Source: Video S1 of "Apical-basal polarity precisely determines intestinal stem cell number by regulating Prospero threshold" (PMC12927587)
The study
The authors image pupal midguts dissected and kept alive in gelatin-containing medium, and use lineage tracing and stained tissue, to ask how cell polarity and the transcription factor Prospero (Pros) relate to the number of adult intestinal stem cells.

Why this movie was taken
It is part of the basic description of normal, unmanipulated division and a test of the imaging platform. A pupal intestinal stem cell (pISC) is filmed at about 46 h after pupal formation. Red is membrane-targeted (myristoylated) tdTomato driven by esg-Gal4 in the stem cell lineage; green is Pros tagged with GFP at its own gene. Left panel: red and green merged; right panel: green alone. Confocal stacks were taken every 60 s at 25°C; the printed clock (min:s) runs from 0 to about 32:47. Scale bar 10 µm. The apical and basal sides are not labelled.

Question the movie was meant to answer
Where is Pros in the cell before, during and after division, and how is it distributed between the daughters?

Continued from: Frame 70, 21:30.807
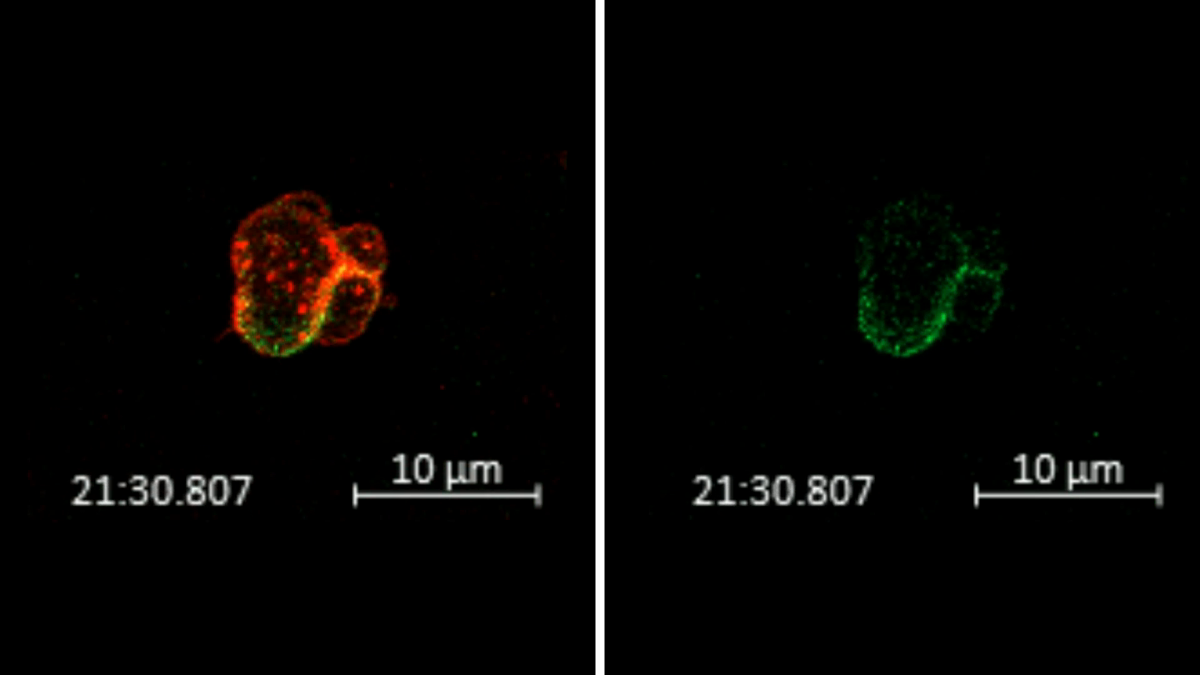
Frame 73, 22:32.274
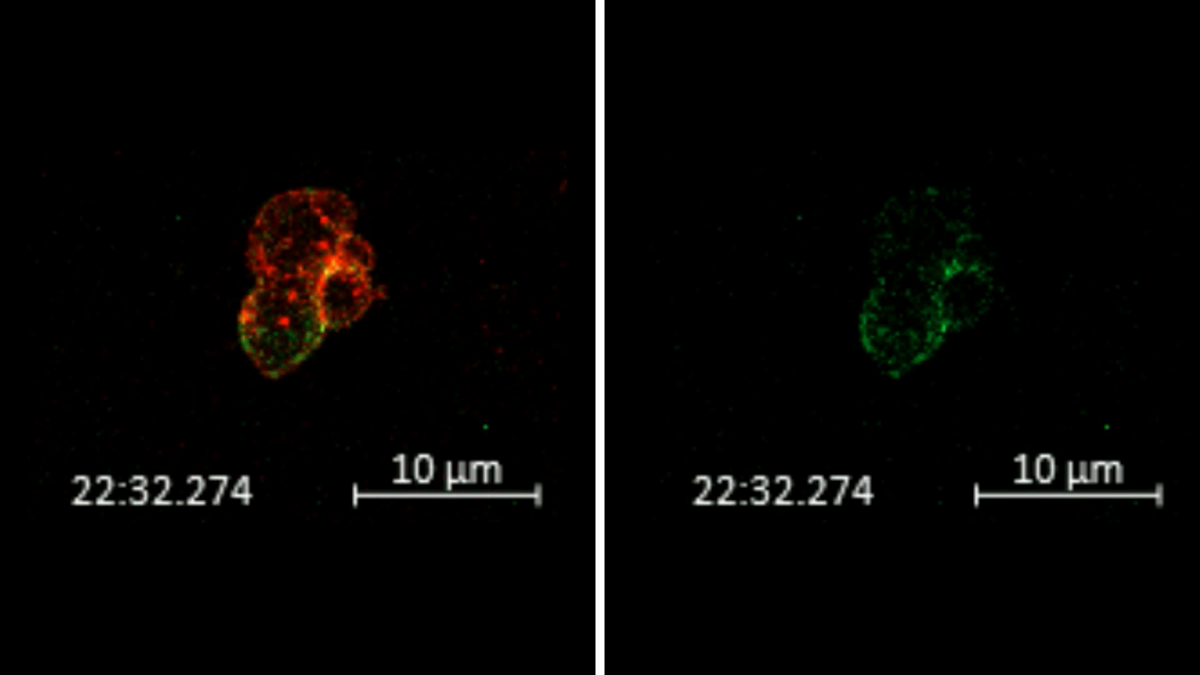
The pISC has begun cytokinesis, which confirms the division axis suggested a minute ago. In that minute it stretched from about 8 to 10 µm, and the shallow indentation deepened into a waist about 3.3 µm wide. Such rapid narrowing fits an actomyosin ring contracting midway between separating spindle poles. A grainy tdTomato line partly crosses the waist, but the halves still look continuous, so separation is not shown.

Because the furrow cuts across the axis running through the crescent, most Pros is being enclosed in one prospective daughter. It lines both flanks of that half, which now ends in a point, while the other half holds only scattered grains. Pros is also grainy inside the richer half, perhaps a cytoplasmic pool or obliquely cut cortex, with no clear nucleus.

The Pros-poor pole's bleb has widened as one side compartment shrank. In other cells, polar blebs relieve pressure during furrowing, which could be happening here. The remaining large side compartment sits beside the furrow and the Pros-rich half, so which daughter will keep it is unclear.

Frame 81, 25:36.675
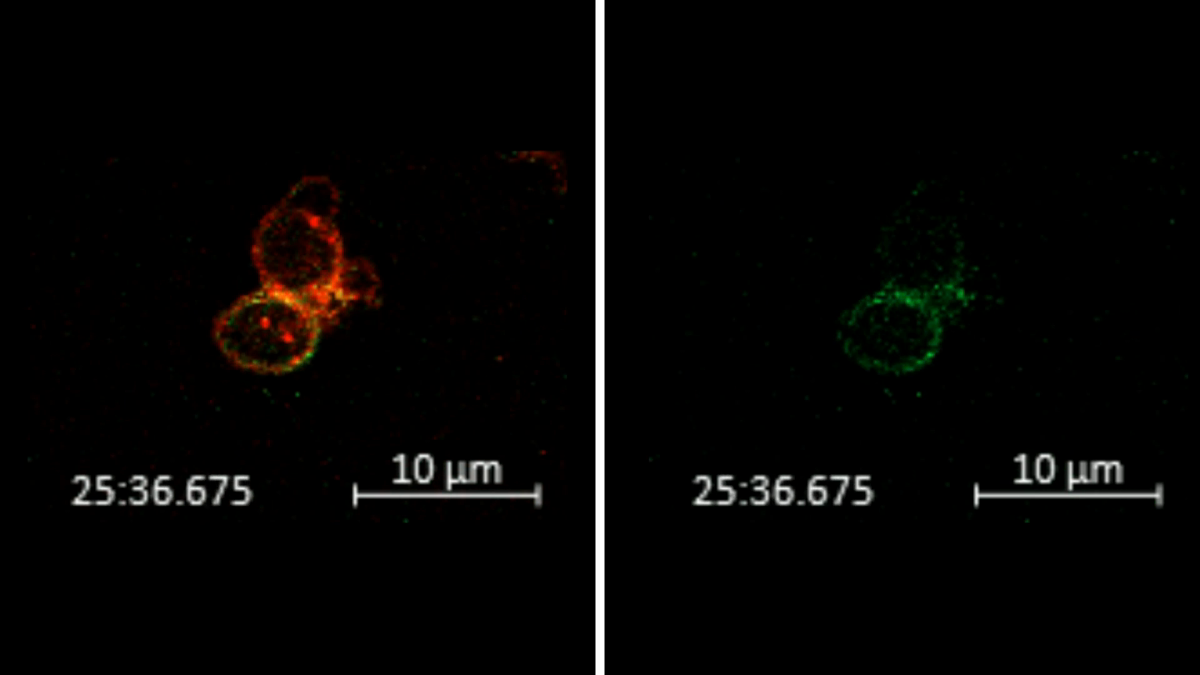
The pISC has furrowed almost completely into two daughters, and the cortical Pros has gone mainly to one. Both rims now round off at a membrane-rich contact, as expected when the actomyosin ring nears closure. A narrow bridge could persist, so abscission is not shown. The Pros-rich daughter is about 5.5 by 4.5 µm and its sister just under 5 µm across, so this plane shows no strong size asymmetry.

Pros now lines nearly the whole edge of the richer daughter, while its sister has only faint grains. The cup has probably spread laterally as mitotic polarity relaxes, though doubled membrane may inflate the signal at the contact. Its interior has become sparser and shows no clear nuclear Pros, so release from the cortex has yet to follow.

The pointed Pros-rich pole swelled into a bleb within a minute and then merged back; later the sister's pole bulged. This fits pressure venting at each pole. The side compartment has shrunk to folded, partly Pros-positive membrane at the contact, its ownership still unclear.

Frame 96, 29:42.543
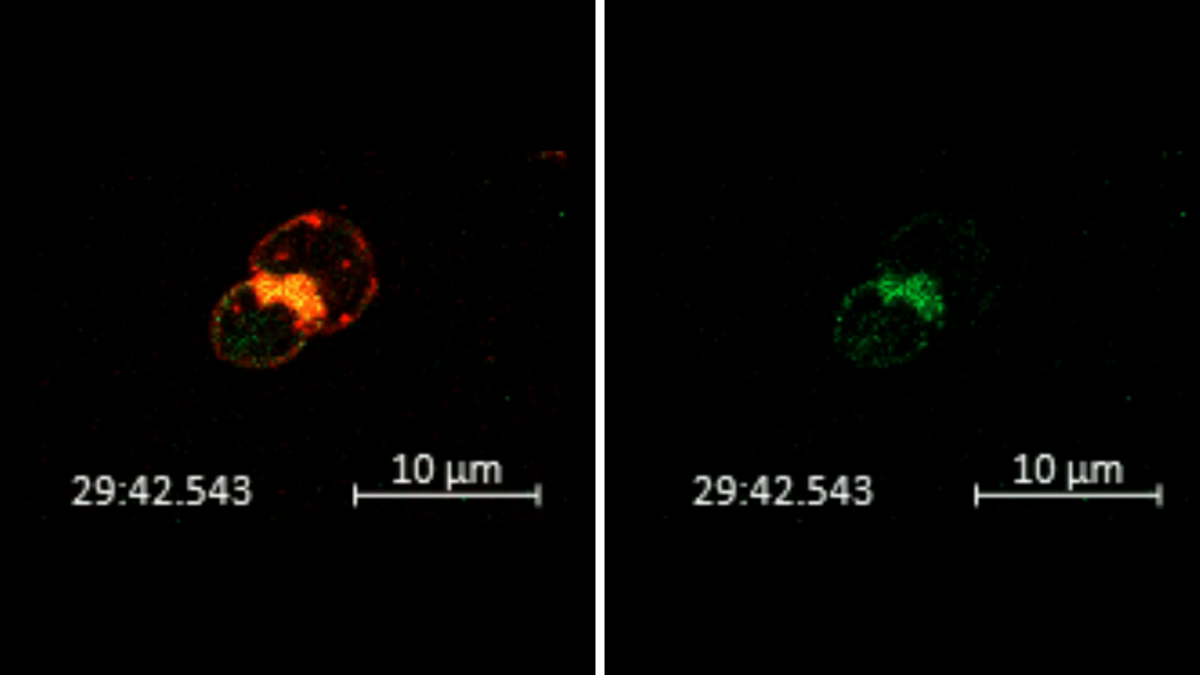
The daughters are settling against each other after furrowing, and the richer one is gaining Pros inside while its outer rim has not yet lost it relative to membrane. Pros grains in its interior have roughly doubled since 25:36, although tdTomato there fell to about a quarter, so membrane cannot explain them. Around its free edge Pros fell by about a quarter, but tdTomato fell with it, and the rim still carries several times more Pros relative to tdTomato than the sister's. Release from the cortex may therefore have begun, but only modestly; cytoplasmic Pros, new synthesis or a changed focal plane could also fill the interior. No sharp nuclear edge is visible. The sister still holds only faint grains, so the unequal inheritance persists.

The contact has thickened into a patch about 4 by 2 µm, strong in both markers and holding more Pros than the rest of the richer daughter in this plane. Daughters often spread their shared membrane after cytokinesis, and a tilted interface that includes the richer daughter's rim would appear this way, so I would not read its Pros as a new crescent.

The sister's polar bleb was withdrawn within a minute. The side compartment swelled, split into lobes and then merged with the sister's outline, so she probably kept it. She now measures nearly 7 µm against about 5 µm for the Pros-rich daughter, which revises my earlier impression of similar sizes, at least in this plane.

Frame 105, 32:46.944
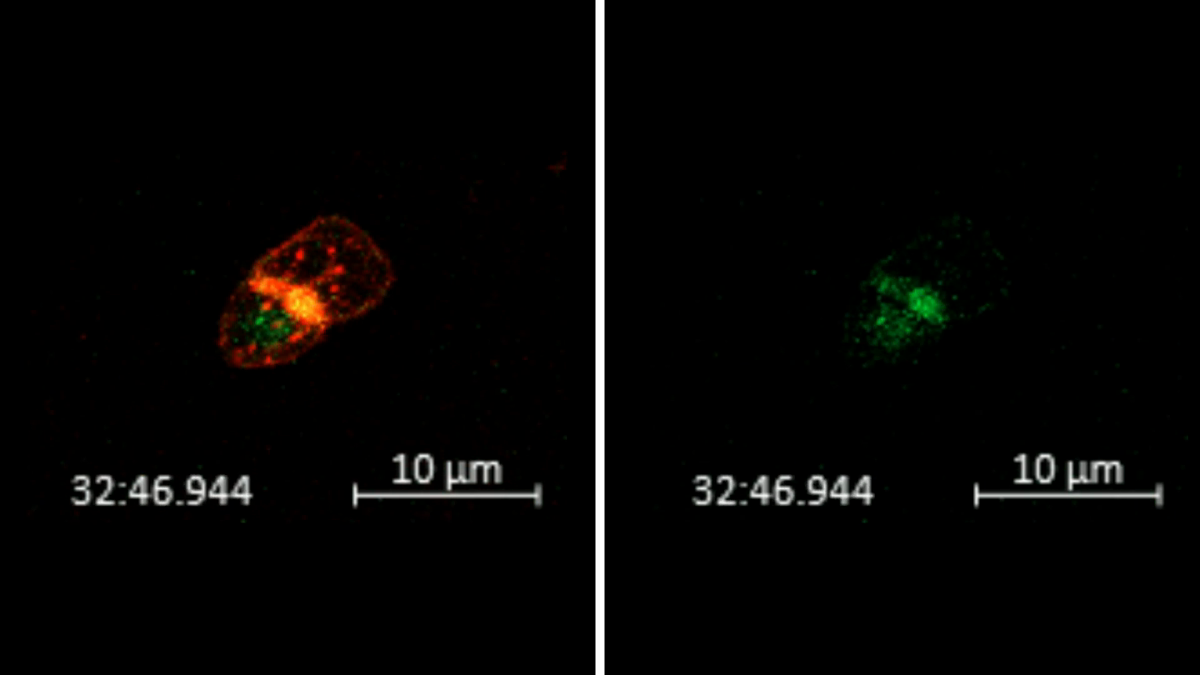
The Pros-rich daughter is moving Pros from its cortex to its interior, probably into a reforming nucleus. The change is abrupt: between 30:44 and 31:45 Pros on its free rim roughly halved, and by now the rim has dropped from about 0.4 to 0.1 in Pros relative to tdTomato, the same as the sister's. Over these three minutes interior Pros has tripled, gathering into a cluster about 2.5-3 µm across, ringed by tdTomato-bright compartments. Release from a cortical anchor followed by nuclear import would explain this, as in neuroblast daughters. However, the cluster has no sharp edge and a tdTomato spot overlaps it, so without a nuclear marker import remains an inference.

The sister shows no comparable accumulation; her interior holds only about a twentieth as much Pros per area. Unequal inheritance has thus persisted for about ten minutes after furrowing began. Whether it sets fate lies beyond this movie, although the group describes Pros as later accumulating in enteroendocrine mother cells and absent from new stem cells (PMC10701448).

The daughters have flattened against each other, and the notches between them have become shallower, suggesting adhesion. Their thick contact has narrowed to a band with one dense focus, perhaps folded membrane or a midbody remnant. Pros there still coincides with dense tdTomato, but internal compartments of similar displayed tdTomato brightness carry almost none, so spillover is an unlikely source. More tdTomato-bright compartments now lie inside both cells, consistent with membrane traffic resuming.

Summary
A pISC can bias a daughter's inheritance by anchoring Pros to one part of its cortex and dividing across that region. At 00:00 and 01:01 the cell was ruffled and undivided, with faint Pros in a central zone poor in membrane, probably a low nuclear pool. By 02:02 central Pros had halved while edge Pros rose, and it stayed low until division, which fits release at nuclear envelope breakdown. The cell rounded by 03:04, when Pros first looked enriched on one flank. That bias was a broad arc by 08:11 and a tighter crescent at 15:22, keeping its place while blebs formed and collapsed around it, which favours cortical anchoring, probably through a Miranda-like adaptor that is not visible here. The cell elongated along the axis through the crescent at 21:30, probably in anaphase, and a furrow cut across that axis at 22:32. By 25:36 furrowing was nearly complete and one daughter held most of the cortical Pros, about four times her sister's in this plane. Pros began to rise inside her by 29:42, but her free rim kept its share until 30:44; by 32:46 the rim matched the sister's and Pros had gathered inside, probably in a reforming nucleus. The daughters stayed attached, flattened along a membrane-rich contact.

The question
The movie answers it partly. Polarity and unequal inheritance are fairly clear: before furrowing, Pros is enriched on one cortical flank (tentatively at 03:04, convincingly at 15:22, when it is about four times the opposite flank relative to tdTomato). During division it surrounds one pole (21:30, 22:32), and afterwards one daughter holds most of it (25:36 to 32:46). The polarity is incomplete, because weaker Pros lies on other sides and faint grains enter the sister. The early central pool and the later central cluster suggest nuclear Pros before and after division, but neither has a sharp nuclear edge. Another dividing progenitor in the set, genotype not confirmed, also ends with a compact central Pros domain in one daughter. Mitotic stages lack a DNA or spindle marker, and this is one cell. Apical and basal sides are unlabelled here; the group's protocol reports basal Pros in dividing pISCs (PMC10701448). Fates are not followed.

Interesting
1. The pISC blebs for about 20 minutes before furrowing, and its blebs are mostly Pros-poor. Pros may bind cortex that detached membrane lacks, or the explant may be stressed. Two other dividing progenitors in the set, genotypes not confirmed, bleb much less in the frames sampled, so heavy blebbing is not required for division. The blebbing is clear, its cause uncertain. Imaging myosin and actin with a spindle marker, and comparing with intact pupae, would test this.

2. The Pros-poor daughter looks larger by 29:42 (nearly 7 against about 5 µm; about 24 against 16 µm² in section, excluding the contact), after a side compartment merged with her outline. The two sections were similar at 25:36. Unequal size could reflect asymmetric cortical tension or who reclaims the protrusion. Confidence is low in a single plane. Volumes measured from the full stacks across many divisions would test it.

3. Pros overlaps a dense membrane patch at the daughters' contact, which from 28:41 holds as much Pros as the rest of the richer daughter in this plane, or more. Spillover is unlikely, because internal compartments of similar displayed tdTomato brightness carry almost no Pros. Pros might be retained or trafficked there, or the patch may be Pros-bearing cortex folded or seen face-on. Confidence is low, because tdTomato is saturated there. Midbody and Miranda labels, with sections along the contact, would separate these.

